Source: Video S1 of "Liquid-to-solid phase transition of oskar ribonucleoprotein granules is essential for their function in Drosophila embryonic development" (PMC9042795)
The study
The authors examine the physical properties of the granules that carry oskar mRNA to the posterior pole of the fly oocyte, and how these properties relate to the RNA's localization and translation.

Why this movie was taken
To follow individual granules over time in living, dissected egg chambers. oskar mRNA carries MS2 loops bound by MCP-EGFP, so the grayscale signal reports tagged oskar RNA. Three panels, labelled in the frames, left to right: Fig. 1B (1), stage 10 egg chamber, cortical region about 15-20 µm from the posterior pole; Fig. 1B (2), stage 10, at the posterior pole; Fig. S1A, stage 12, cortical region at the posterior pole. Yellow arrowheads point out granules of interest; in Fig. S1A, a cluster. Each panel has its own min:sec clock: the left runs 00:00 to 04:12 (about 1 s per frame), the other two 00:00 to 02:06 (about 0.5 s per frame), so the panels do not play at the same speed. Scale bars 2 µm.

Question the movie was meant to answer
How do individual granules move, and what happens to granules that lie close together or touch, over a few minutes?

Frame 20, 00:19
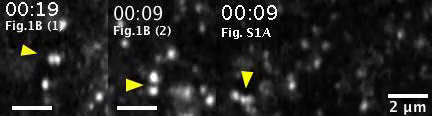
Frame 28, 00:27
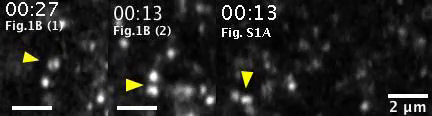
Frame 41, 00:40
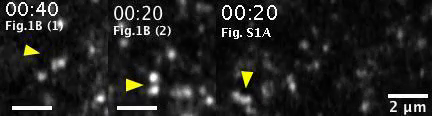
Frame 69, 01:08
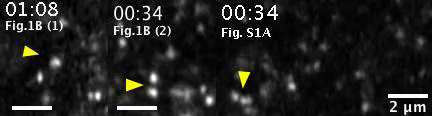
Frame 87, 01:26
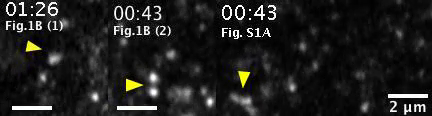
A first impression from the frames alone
The pair and the rod wobble within limited angles instead of tumbling freely. The notes call this tumbling, but the sampled frames suggest confined rocking. Whenever the marked pair has a readable long axis, it is either roughly level or tilted one way (00:36-00:43, 01:26, 02:09-02:38, 03:07-03:43), and it is nearly level again at 04:12. The opposite tilt is not clearly seen. The neighbour stays within a few tens of degrees of upright whenever it is elongated. An unattached body of about half a micrometre should lose its orientation within seconds to tens of seconds, even in cytoplasm far more viscous than water. Keeping a preferred axis for minutes would suggest a tether, a cage, or alignment along a local filament or membrane away from the pole too. Out-of-plane turning is not measured, and one pair plus one rod is a small sample.

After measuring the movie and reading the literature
Granule pair turns slowly; tether not shown
One pair of touching oskar RNA granules in a fly oocyte swung through more than 100 degrees in four minutes, at about the speed expected of a loose pair in such thick fluid though with a weak sign of being held back, and the "upright" neighbour shares its vertical stretch with most granules in all three recordings.

Two touching oskar granules that do not fuse make a small pointer whose axis can show whether they are held. The claim was that this pair, and a rod beside it, only rock within limits because something tethers them.

The tests that would prove or exclude a tether come first. More pairs, 3D imaging and cytoskeletal drugs are not available here; the other movies lack comparable pairs. The one test that could be run is mixed: against free rotation matched at short lags, the pair turns less than expected over 30-120 s (about 2.5-8% of simulations; stricter for statistics chosen afterwards). Free rotation is therefore not shown either.

What is seen: the one pair prefers level to right-rising axes (order 0.74, or 0.58 with another blur model). But it does show the opposite tilt, in 16 of 253 averaged frames, reaching -28 degrees, and later rises to +77 degrees and returns. The range is 109-136 degrees. The one pole pair, by contrast, keeps its axis with an SD of 2.6 degrees.

The stated reason for a tether was that a free body loses its axis in seconds to tens of seconds. A published oocyte viscosity of 1.4 Pa s and the paper's 0.4 um granules predict about 26 square degrees per second for a free doublet. The unsmoothed rate is 28-38. At such rates four minutes is short, and 18-30% of free simulated pairs stay within 109 degrees. Smaller granules, which the 0.29 um median projected separation permits, or the isotropic blur model, would make free rotation a poorer fit. A soft cage fits as well. I put "no tether needed" at 60% and a cage at 35%.

The rod should be dropped as evidence. Other granules share its upright axis: 10 of 10 tracks in its panel, 5 of 6 and 13 of 18 in the other two. One direction common to three recordings points to the imaging; Airyscan Fast was used, but the optical cause is untested.

The paper attributes granule motion to Brownian movement and flow and shows this pair at several tilts in Fig. 1B; Fig. S1A was also checked. Neither plots an angle. What is new is an angle record for one pair, ordinary in rate, with a weak hint of restraint. The authors' roughly 70 pairs and clusters could settle it.

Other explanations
(a) Soft cage or elastic tether. For: the 30-120 s MSAD deficit, uneven axis, translation MSD sub-linear at 10-40 s; a simulated 3D cage of width 25-30 deg with D 0.006 spans the observed S, range, short-lag and 60 s MSAD. Against: opposite tilt, +77 deg swing, renewed growth at 150-180 s. About 35%; needs more pairs in 3D and drug treatments, which cannot be run here.
(b) Rigid anchoring as at the pole. Against: SD 2.6 deg there versus a range over 100 deg here. Under 3%.
(c) Rod truly aligned with a filament or membrane. For: more elongated (median aspect 1.7) than bright left-panel neighbours (1.38). Against: the same vertical axis in 28 of 34 other tracks over three panels, and elongation grows as it dims (Spearman -0.69, confounded with time). Exceptions: 6 of 34 tracks are not vertical. About 10%.
(d) The pair's preferred angle is only a PSF artefact. Values depend on the PSF (S 0.74 vs 0.58), but synthetic doublets are recovered at all angles. About 5%.

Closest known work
Nearest: PMC9042795 (source, opened), the same pair, described as non-fusing with Brownian and flow motion. Left as new: angle against time for this one pair and a comparison with free rotation.
PMC5688094 (opened, passages): vesicles in Drosophila oocytes show active diffusion and advection; source of 1.4 Pa s. Same cytoplasm, but vesicle translation, not RNP rotation.
PMC13692671 (opened, passages): oskar RNP diffusion with cytoplasm about 1000 times more viscous than water; no orientation in the passages read.
PMC7112953 (opened, passages): myosin-V/kinesin-1 competition for cortical anchoring of oskar/Staufen; a possible tether, no angular data in the passages read.
PMC6354740 (opened, passages): confined rocking of rods on lipid membranes in vitro.
PMC5638882 (abstract only): rotation of rod-shaped cargo in live cells.
My searches found no measurement of RNP doublet rotation; that is limited to open-access titles and abstracts.

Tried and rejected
Opposite tilt absent: rejected, frames 49-64. Rod as independent evidence of alignment: rejected, 28 of 34 other tracks in three panels are near-vertical (the first right-panel count in a check included the scale bar region and was redone). Seconds-scale loss of axis as the free expectation: rejected for 0.4 um granules at 1.4 Pa s. Smoothing as the cause of the rate: checked, the unsmoothed slope agrees. Stable plateau: not established, but the deficit at 30-120 s goes against simple free rotation. Duplicated frames: none. Control movies: not resolvable.

